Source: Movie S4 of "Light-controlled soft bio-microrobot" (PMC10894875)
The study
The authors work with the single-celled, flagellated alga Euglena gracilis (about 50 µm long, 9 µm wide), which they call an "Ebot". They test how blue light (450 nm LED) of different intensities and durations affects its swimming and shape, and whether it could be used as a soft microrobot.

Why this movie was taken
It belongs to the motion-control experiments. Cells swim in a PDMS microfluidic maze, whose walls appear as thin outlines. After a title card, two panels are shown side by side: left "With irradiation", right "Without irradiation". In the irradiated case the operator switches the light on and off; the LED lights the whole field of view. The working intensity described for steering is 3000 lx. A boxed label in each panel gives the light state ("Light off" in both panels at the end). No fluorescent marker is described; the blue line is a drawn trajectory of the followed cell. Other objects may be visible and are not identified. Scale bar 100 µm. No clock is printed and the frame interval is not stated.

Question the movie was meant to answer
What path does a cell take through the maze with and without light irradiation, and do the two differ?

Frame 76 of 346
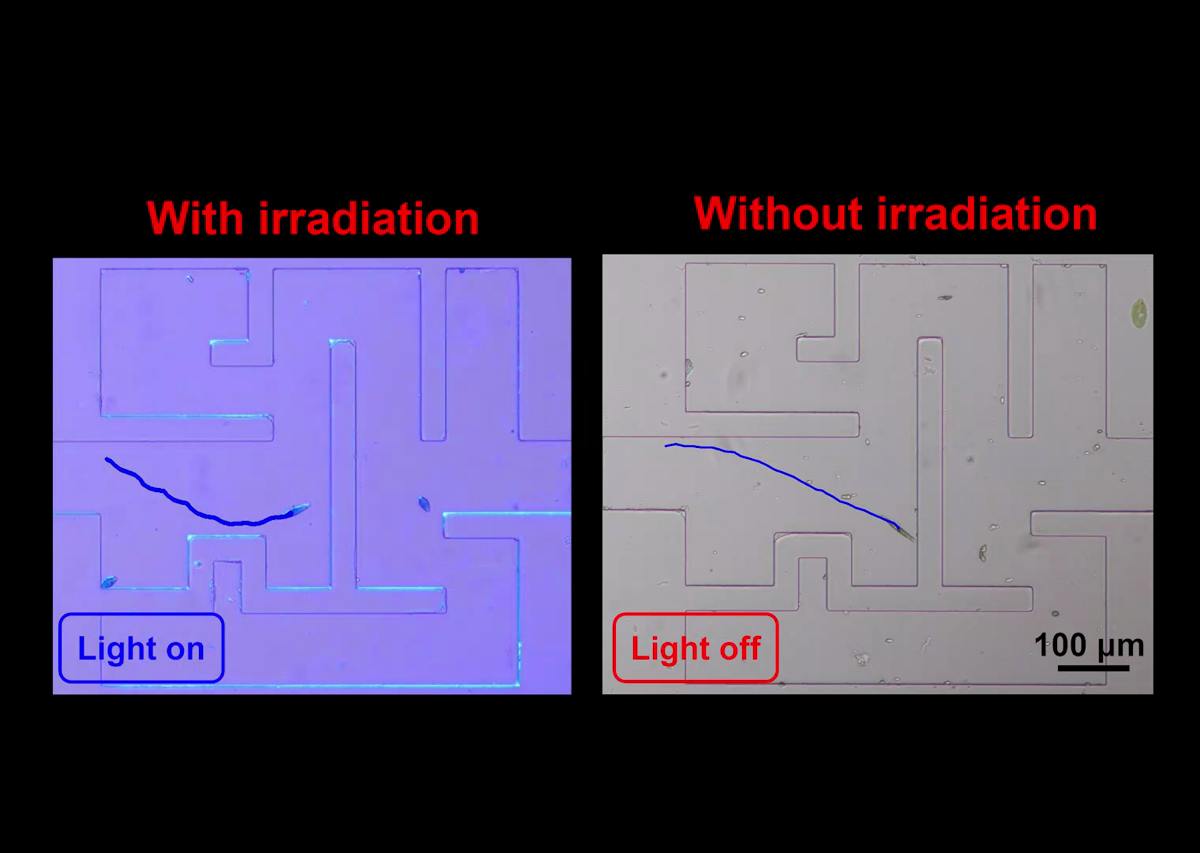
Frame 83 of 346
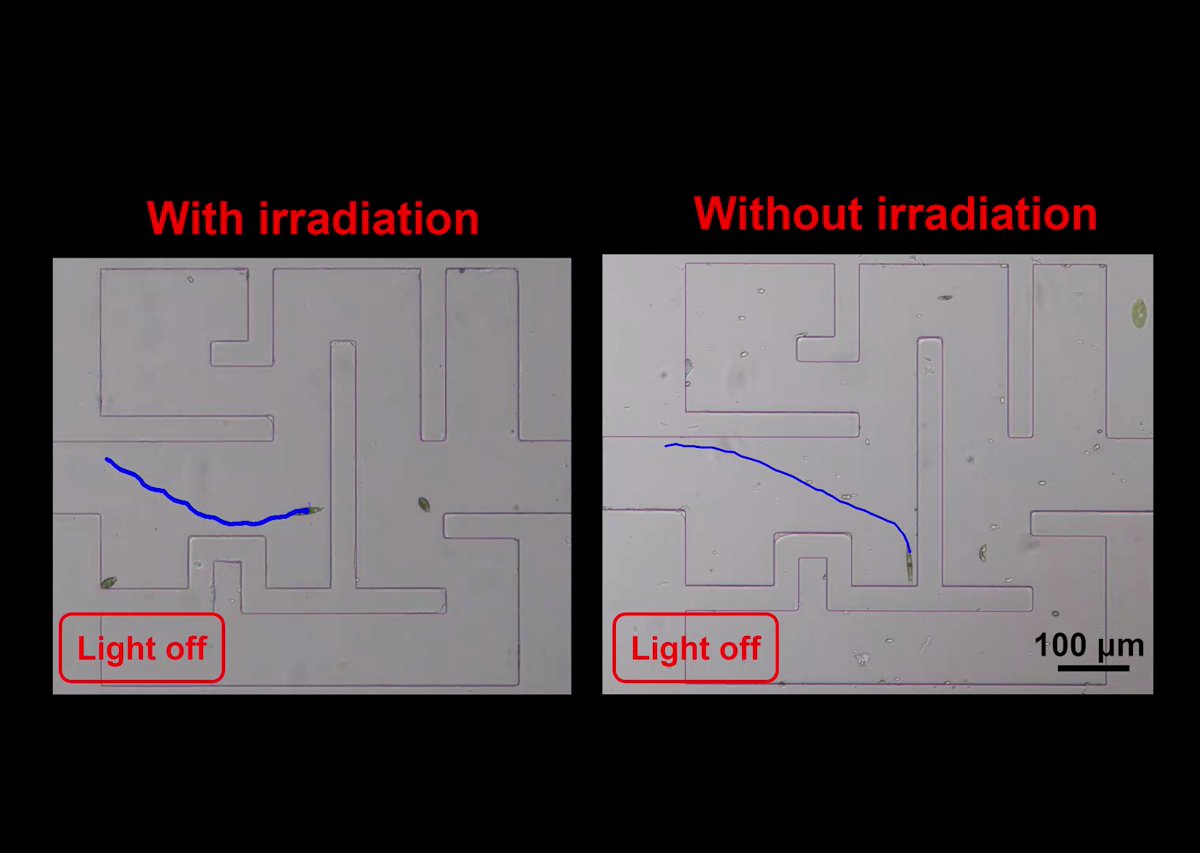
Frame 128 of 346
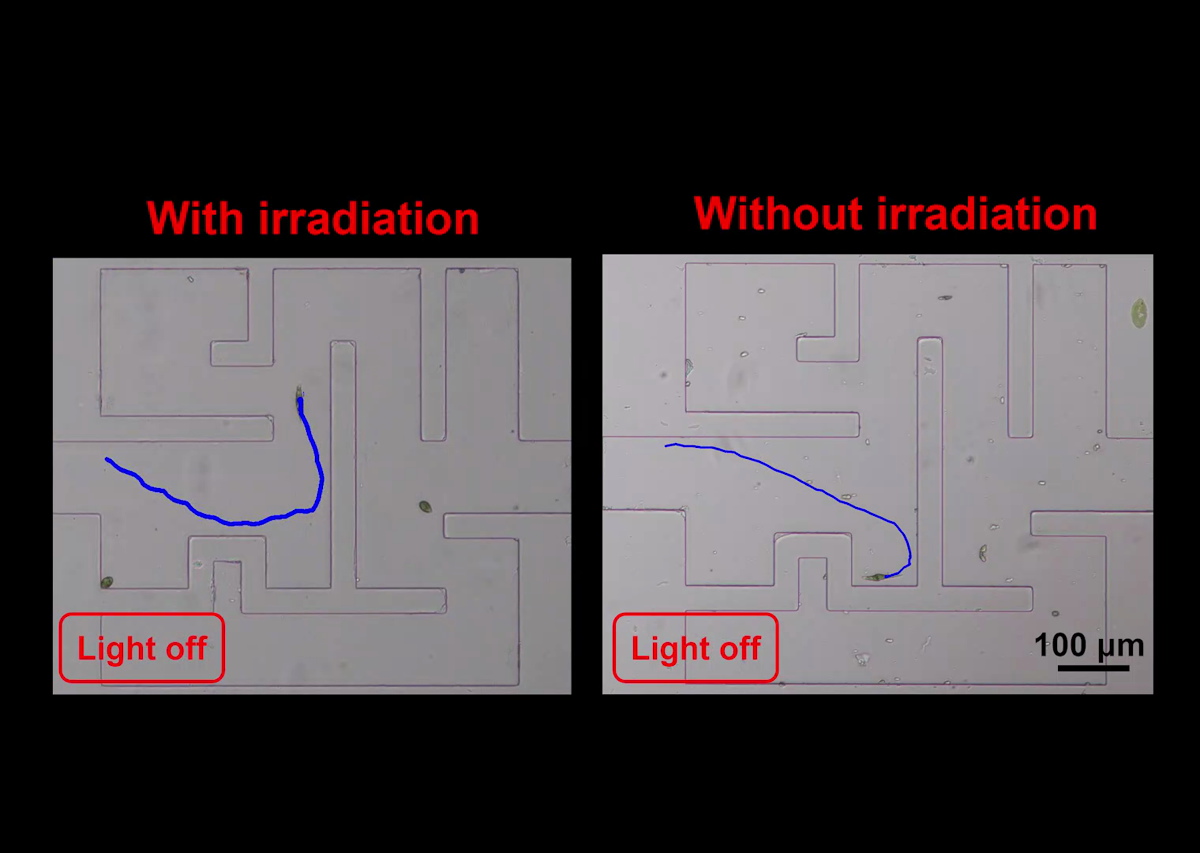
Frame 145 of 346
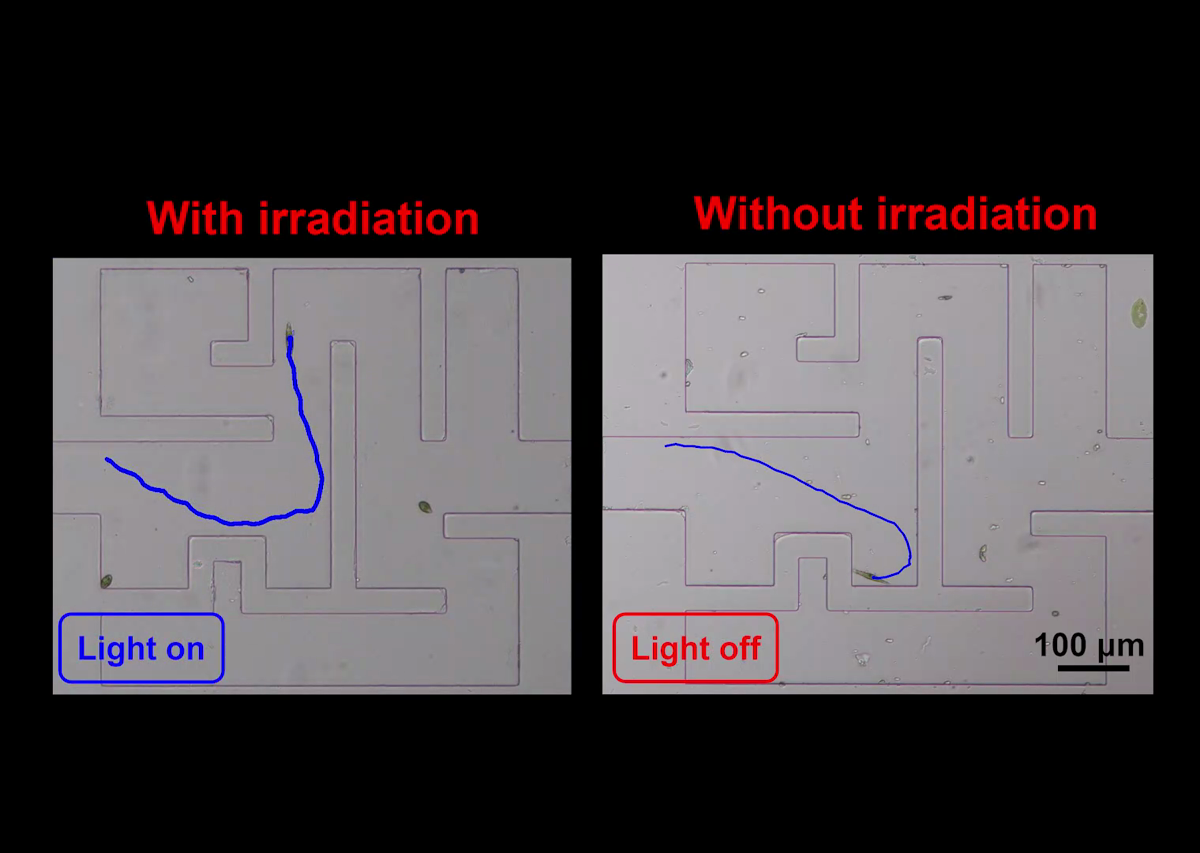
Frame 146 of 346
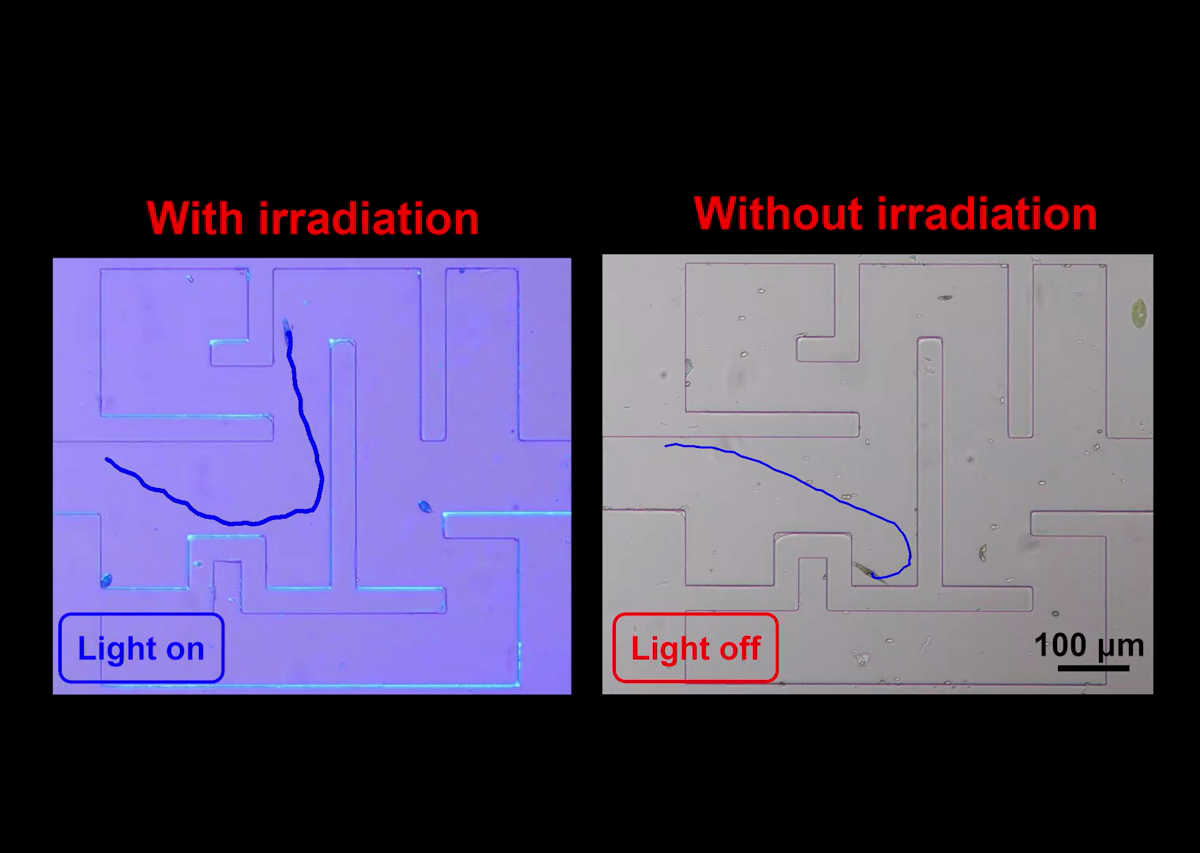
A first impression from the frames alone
Each light pulse may last about one body roll or less, so roll phase could decide which way the cell turns. During steady swimming the posture repeats about every 9-10 frames; frames 326, 336 and 346 show nearly the same tip-down posture. The pulses last only about 5-9 frames. If the repeat is the helical roll, as established for Euglena, the roll gives this clockless movie an internal clock, and each pulse covers about one roll or less. The eyespot and flagellum would then be caught at different orientations each time. Inference: this could explain why the turns went left, right and left, and why pulse 3 added little that the wall cannot explain. Oblique LED light, suggested by bright wall faces on one side, would strengthen the phase effect.

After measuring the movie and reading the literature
Light pulses last about one body roll
In one swimming alga, four steering flashes each lasted roughly one turn of the body about its own axis (about 0.6 to 1.3 turns), but the movie cannot show that the moment in the roll decided left or right, and two of the four turns began only after the light was off.

What this movie cannot do comes first: with one cell and four flashes it cannot test whether roll position decides the side of a turn. That needs many flashes at measured roll phase, in open water, with known lamp angles.

A Euglena pulls itself with one front flagellum while its body rolls. Strong blue light makes the flagellum beat sideways, so the cell stops and turns. The first reader noticed that each flash lasts about one roll and suggested that roll position at light-on decides left or right.

The timing is roughly right. The flashes last 7, 9, 5 and 8 frames. The ten-frame posture repeat exists, but late in the track. Before the flashes the path wiggles every seven to nine frames, although two of five windows do not beat shuffled data and the unlit cell gave no usable period. The flashes then cover about 1.0, 1.3, 0.6 and 1.2 rolls: two of four exceed one. Two of every five frames are repeats, so a roll has only about four images. Durations printed in Fig. 2f set against S3 (67-133 ms per frame), and the stated swimming speed, suggest about 80 ms per frame and a roll within the paper's 1-2 Hz. That clock is inference.

The proposed consequence is unsupported. Only flash 4 gives a turn mostly in the light and clear of walls. After flash 1 the cell stands still, then turns left with its tip at a wall. After flash 2 it swings right only after light-off, by less than the paper's duration rule predicts. At flash 3 it was already turning beside a wall. Estimated onset phases are close for the two right turns but nearly opposite for the two left turns, and shift by roughly 40-90 degrees with small period changes.

The other movies lean elsewhere. Under steady light each cell holds one sense: four of four S2 tracks and the S1 spin are anticlockwise. S3 gives four anticlockwise and two clockwise. Ten of twelve is not a coin toss, though clips may be selected, and the maze track itself goes two and two. Phase may set when a turn starts rather than its side.

The lamp looks oblique: only upward-facing wall edges shine.

The ingredients are in print: roll rate, pause and angle against duration in the paper, roll-gated turning in PMC11588070, rotation and light-off freezing in PMC5325543. The images of Figs. S4-S7 were not seen.

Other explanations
1. ROLL PHASE AT LIGHT-ON DECIDES LEFT OR RIGHT (the reader). For: pulses last about one roll; 2 left and 2 right; lamp looks oblique; best-fit phases of the two right turns lie close together (-37, -75 deg). Against: the two left turns are nearly opposite (-135, +61); each phase moves by roughly 40-90 deg when the period changes by 0.7 frame; pulse 3 was already turning and pulse 1 had a wall, so only 2 of 4 events are usable; turns 1 and 2 begin about 8-12 frames after light-off, more than a roll after onset. About 0.10.
2. ROLL PHASE DECIDES WHEN, NOT WHICH WAY. For: under steady light each cell keeps one sense, S2 4 of 4 anticlockwise, S1 spin about 360 deg one way in its 12-frame pulse; 10 of 12 panels anticlockwise, two-sided binomial p about 0.04. Against: cells may be shared between panels and clips chosen; 2 of 12 are clockwise and S4 is 2 to 2, which a fixed sense does not predict. About 0.3, compatible with the best explanation.
3. WALL STEERING. Fits pulses 1 and 3 (2 of 4); not pulse 4.
4. ALIASING. About four images per roll leave room for a faster true rate; made unlikely, not excluded, by agreement with 1-2 Hz.
5. FROZEN VIDEO as cause of the standstill. Rejected: small changes in cell and bystander continue.

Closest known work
Nearest, PMC11588070 (opened, passages): Euglena rolls at about 1 Hz; a direction-sensitive receptor on the rolling body switches the flagellum to a turning beat; phase between receptor signal and turning sets steering toward or away from light; half-roll delays modelled and tested; polygons at about 500-1500 lx and spinning above 3000 lx credited to its ref. 11 (not opened). Same: roll-gated turning. Left as new: only a test of left/right choice against roll phase for whole-field flashes of one roll, absent from the passages read, and not provided by this movie.
PMC5325543 (opened, passages): whole-field blue gives on-site rotation, and freezing at light-off. Differs: 32 s pulses, no turn side or phase in the passages read.
PMC10894875 (source, opened): angle against duration, without side or phase.
PMC8075587, PMC9986316, PMC5199022, PMC11074283: search listings only, not opened.

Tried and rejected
Body-angle fit from visible cell pixels: inconsistent periods 6.6-15.9, because the drawn line hides the rear half; replaced by path wiggle. Tip-to-mask direction: too noisy. Unlit cell as roll control: no significant period in two windows and a slow drift at the scan edge in the third, so the wiggle method has no independent positive control in this movie. Onset phase against side: uninformative. First crops missed the cell; used only for lamp glare. Movies S5-S8 not opened (deformation, narrow channels).

